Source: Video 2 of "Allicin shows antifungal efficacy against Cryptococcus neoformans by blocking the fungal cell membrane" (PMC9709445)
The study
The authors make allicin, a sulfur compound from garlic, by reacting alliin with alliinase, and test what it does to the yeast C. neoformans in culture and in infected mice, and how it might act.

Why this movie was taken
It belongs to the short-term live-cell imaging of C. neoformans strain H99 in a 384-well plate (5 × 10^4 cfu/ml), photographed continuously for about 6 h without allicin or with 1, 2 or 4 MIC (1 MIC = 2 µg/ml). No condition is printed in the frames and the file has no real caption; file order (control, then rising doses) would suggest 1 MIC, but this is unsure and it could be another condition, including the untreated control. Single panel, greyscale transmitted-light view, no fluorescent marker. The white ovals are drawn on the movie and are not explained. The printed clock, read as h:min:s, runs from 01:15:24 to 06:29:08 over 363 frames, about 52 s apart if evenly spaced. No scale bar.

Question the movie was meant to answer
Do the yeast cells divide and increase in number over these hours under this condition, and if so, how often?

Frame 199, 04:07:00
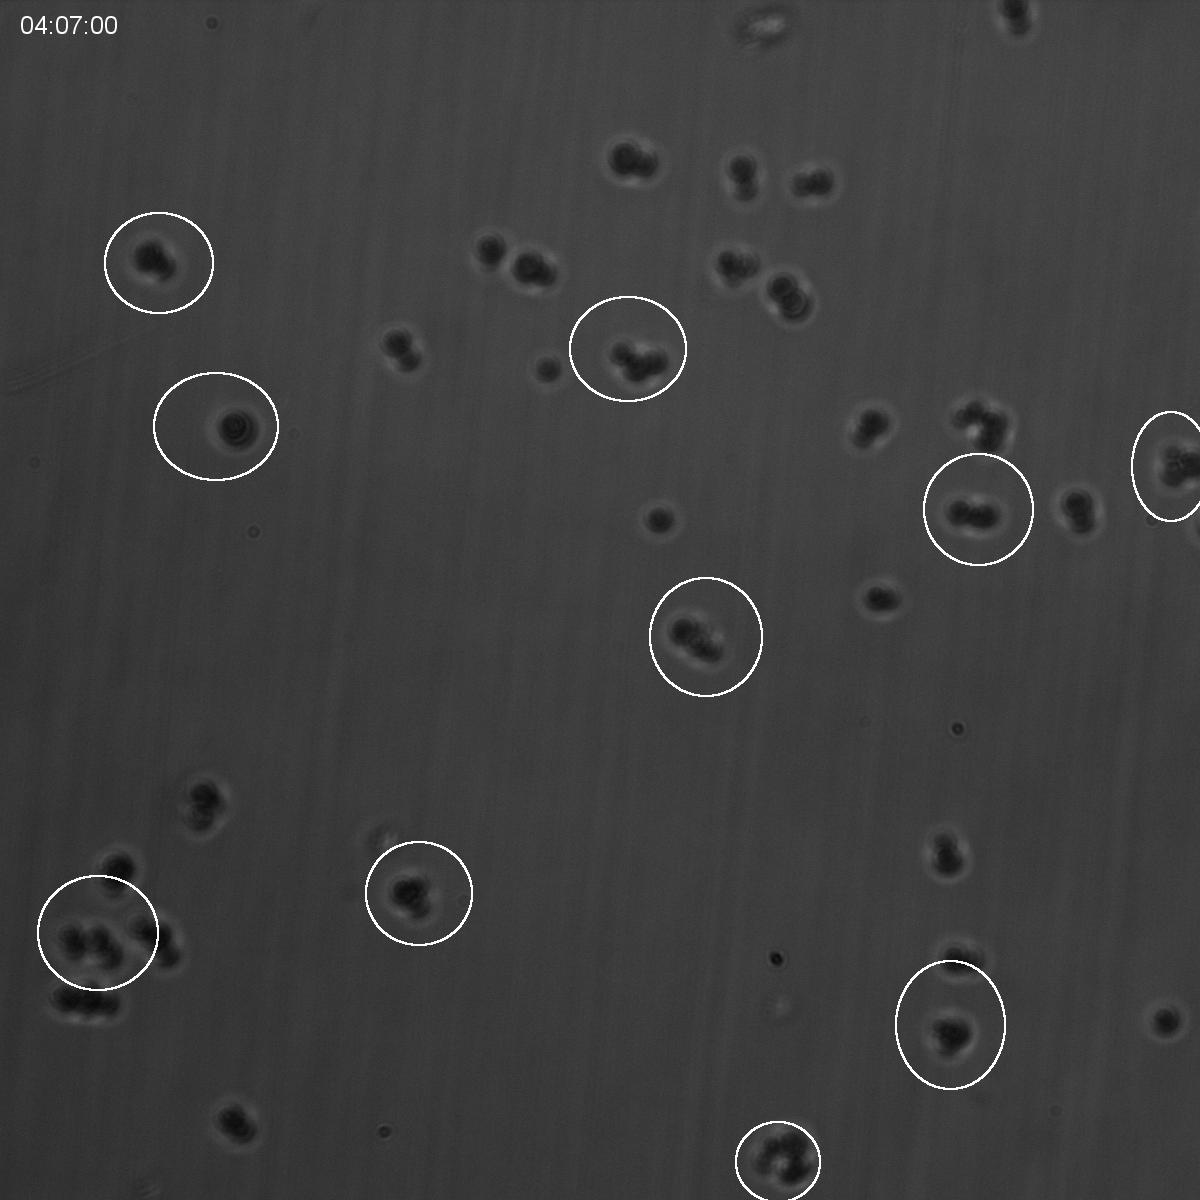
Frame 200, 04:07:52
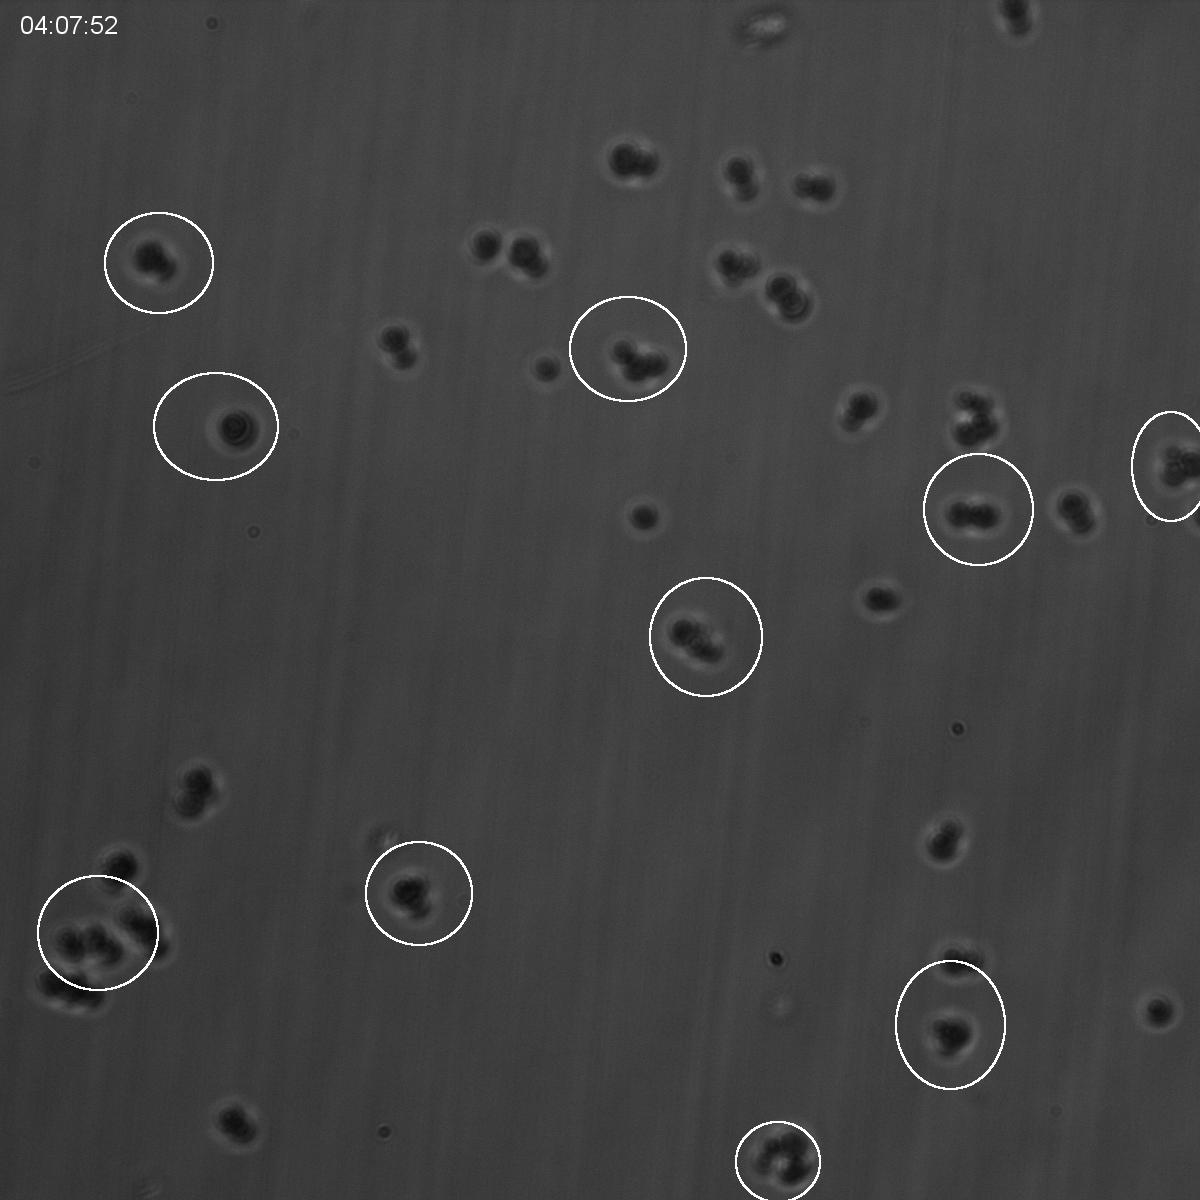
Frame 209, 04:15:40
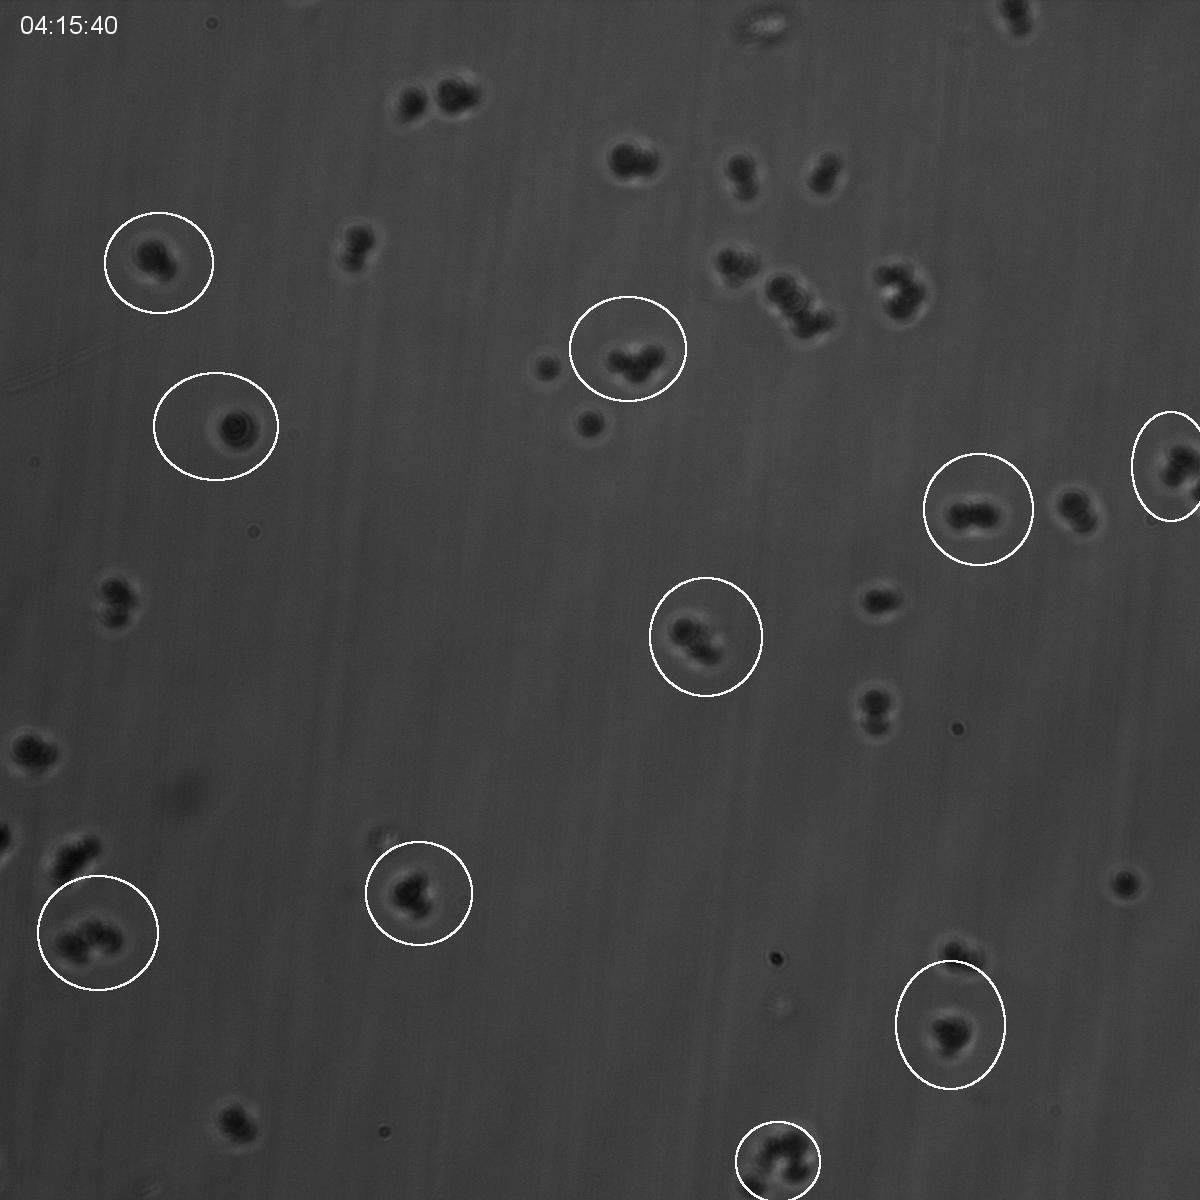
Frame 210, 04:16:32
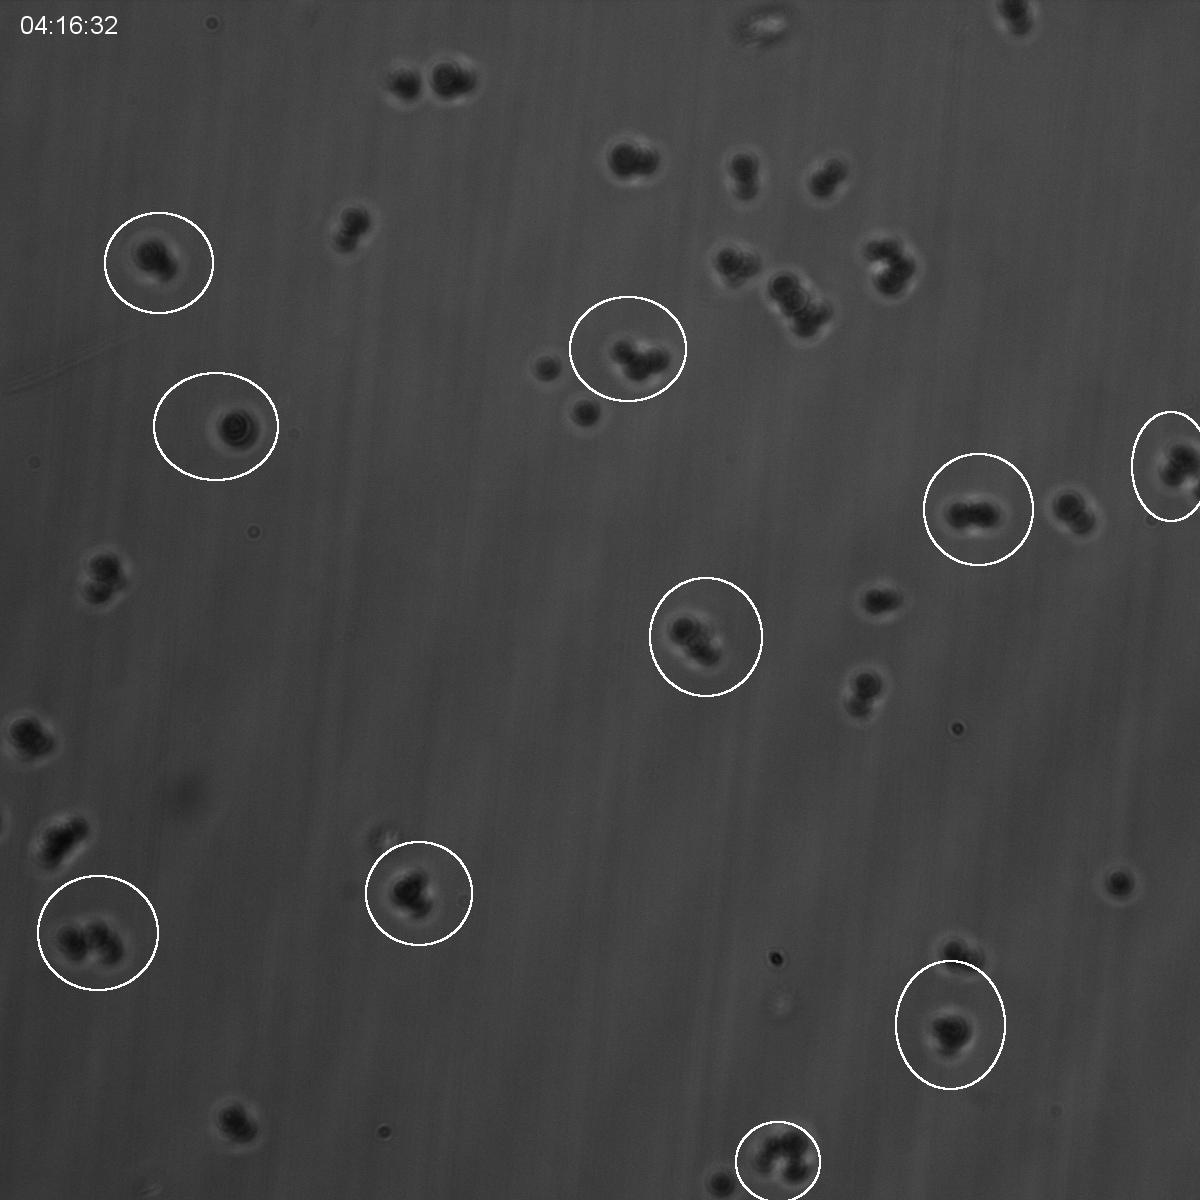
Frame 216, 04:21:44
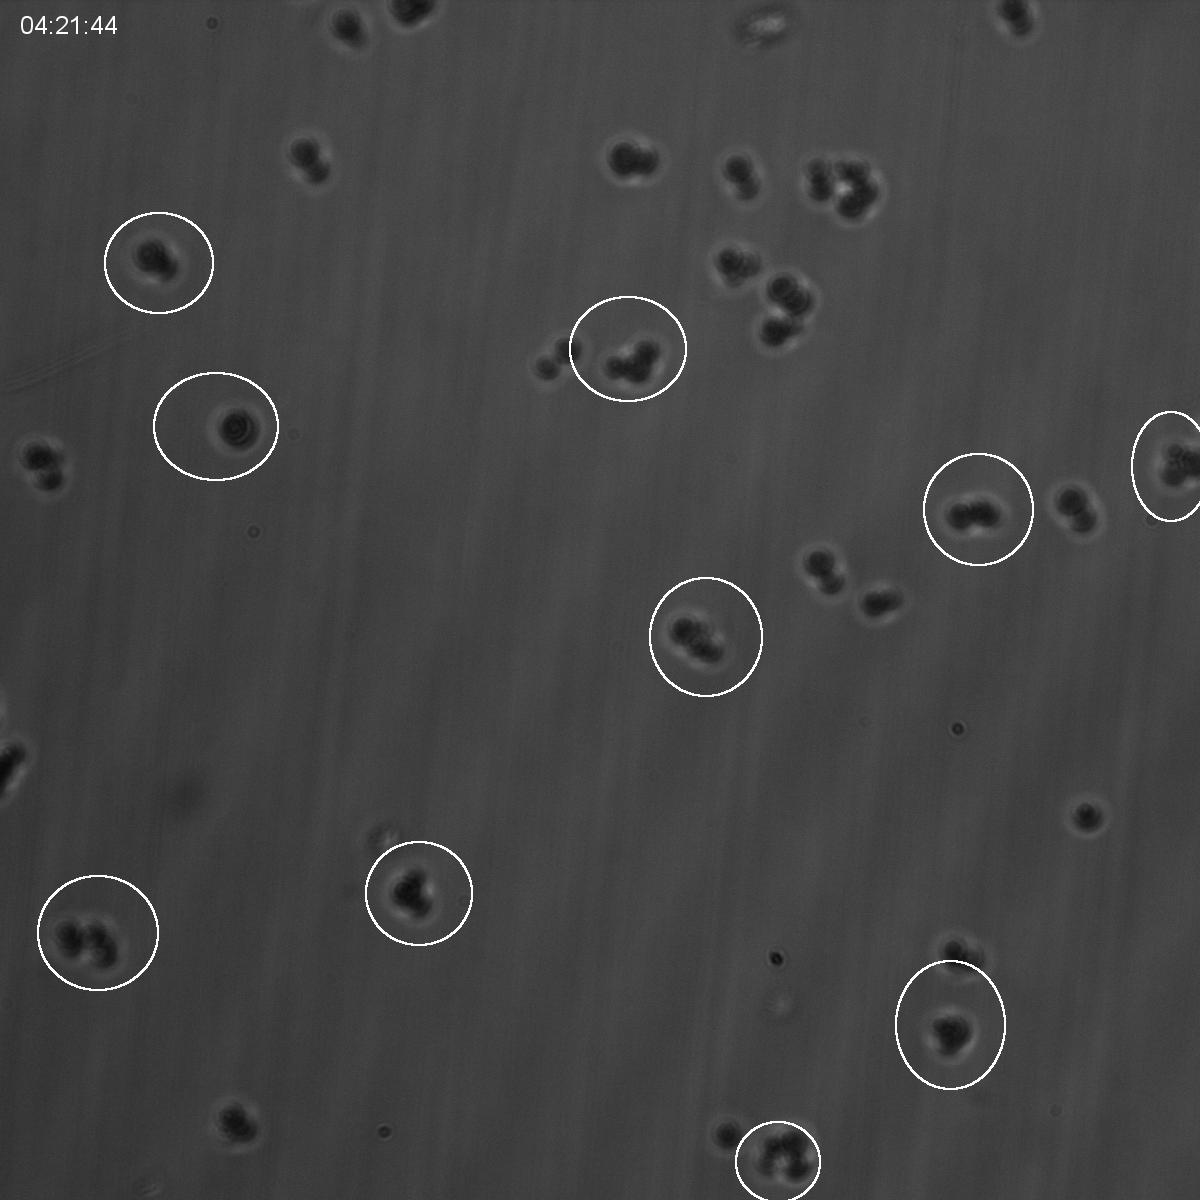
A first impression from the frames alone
In several releases the larger mother or group is carried off and the small cell stays stuck to the well. In the frames, four separations (about 04:02, 04:24, 04:27 and 06:06) leave one small round cell at the anchored site while the larger partner drifts away. In the second-left oval the remaining cell covers about half the former area. The central oval differs: there, daughters leave and a remnant stays. One inference is that a bud formed against the floor, or its new wall and thin capsule, adheres better than the older mother surface. A simpler alternative is that flow pulls harder on the larger body. If adhesion changes with cell age, this would affect how Cryptococcus disperses or colonises a surface.

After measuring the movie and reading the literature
Mother yeast sometimes drifts away, bud stays stuck
In one film of apparently untreated Cryptococcus yeast, the smaller part stayed stuck to the well floor in five of seven partial separations, and in three of the five where mother and bud can be told apart it was the bud that stayed, which is too few and too mixed to say that young cells stick better.

The tests that would decide the cause (z-stacks, wall and capsule stains, controlled flow) do not exist for this film. What can be settled is which piece stays and which partner moves.

Yeast cells here drift over the floor, stick, bud, and sometimes part. The first reader's four separations are all real: about 520, 575, 685 and 1060 px² leave, and 315, 390, 470 and 550 stay. A fifth follows at frames 361-363. But in the central oval the larger group stays and smaller cells leave, twice, and two groups come off whole. The smaller part stays in 5 of 7 partial releases, p=0.45. Where identity can be given, the bud stays in 3 of 5, one of them by size only.

Two sites were followed from landing: a single cell stuck, budded, and was later carried off while the bud kept the site. At the second site the mother slid about 21 px beforehand and her bud about 5; at the third, which landed as a pair, the bud was the pivot (4.3 against 1.0 px in x). At the first the difference is weak, and a passing pair may have triggered the release.

I then measured six other stuck pairs. Overall the bud is steadier in 5 of 8 assignable pairs, unclear in 2 and reversed in 1. The reversed pair, at (821,186), is the one that later gives the fifth release, so the cell left there may be the founder. Synthetic pairs show the fit can find either pivot. All six departures measured go the way free cells drift.

The best explanation is mechanical and inferred: the partner touching the floor stays, and the current takes the other. Sometimes the bud has become that partner. A stickier new surface is possible but untested, and the reverse cases speak against a rule; drag on the larger body alone fails at the central oval.

The passages read in the paper concern division, and Tables 1-3 other experiments. Fig. 2D places this movie in the Control row and Video_1 in the 4 MIC row. Video_1 hardly buds, so it cannot test the claim.

In the nearest paper opened, PMC7957021, daughters of C. neoformans attach to a coverslip after budding. What is left as new is small: at two sites the founder leaves and her bud keeps the place.

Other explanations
1. New bud surface or thin capsule adheres better than the mother's (about 15%). For: in S1 and S2 (2 sites) a mother that stuck first leaves while her own bud stays; bud steadier in 5 of 8 pairs. Against: mother stays in 2 of 5 assignable releases; mother pivot at (821,186); two groups leave whole; many stuck clusters last to frame 363; no stain.

2. Drag alone takes the larger body (about 10%). For: larger leaves in 5 of 7; all six measured departures are downstream. Against: larger stays in 2 of 7; S2 radii nearly equal (11.7 against 10.7 px). Drag as the force that carries the free partner is likely.

3. Chance choice of partner (about 10%): 5 of 7 gives p=0.45, so not excluded.

4. Knock-off by a passing cell: possible at S1 (pair passes in frames 190-194); none seen in the crops at S2, S3 and S4. A trigger at most.

5. Artefact (focus, splice, threshold): rejected; pieces are resolved frame by frame and the retained cell holds its position.

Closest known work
Nearest: PMC7957021 (opened, keyword passages). C. neoformans on coverslips filmed each minute for 5 h; mothers bud about every 1.3 h, and some daughters attach to the coverslip after budding and bud in turn. Same: a daughter gains its own attachment. Left as new here: a founder that stuck first drifts off and leaves her bud (2 sites seen from the landing), with the retained bud the steadier partner before release in S2 and S3. The passages read do not score who stays.

PMC6707306 (opened, keyword passages): Candida albicans under flow rolls, attaches, then stays or disperses; another species, no mother/daughter scoring in what I read.

PMC6854031, PMC11050866 (abstracts only): old C. neoformans mothers have thicker walls and other changed traits; no surface-retention result in what I read.

PMC5425278, PMC3493551 (abstracts only): devices keep S. cerevisiae mothers and wash daughters off, the opposite outcome, imposed by the device.

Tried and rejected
Checks returned no output; redone as 9 and 11-13. Some crops in checks were mis-centred and not used. The census skips the first and last 6 frames and flags swivelling clusters as losses, so candidates used were checked by eye; the fifth release was found by eye. Founder size did not identify the partner at S4 (founder radius 13.8-14.2 px, retained 13.8) or at the fifth site (9.0, 11.1). In a check all six extra pairs seemed to have the small disc as pivot; the overlays showed this was wrong for (821,186), where the discs miss the swinging bud, and unassignable for (787,298), where the sizes are equal and labels swap. Both were removed from the support.

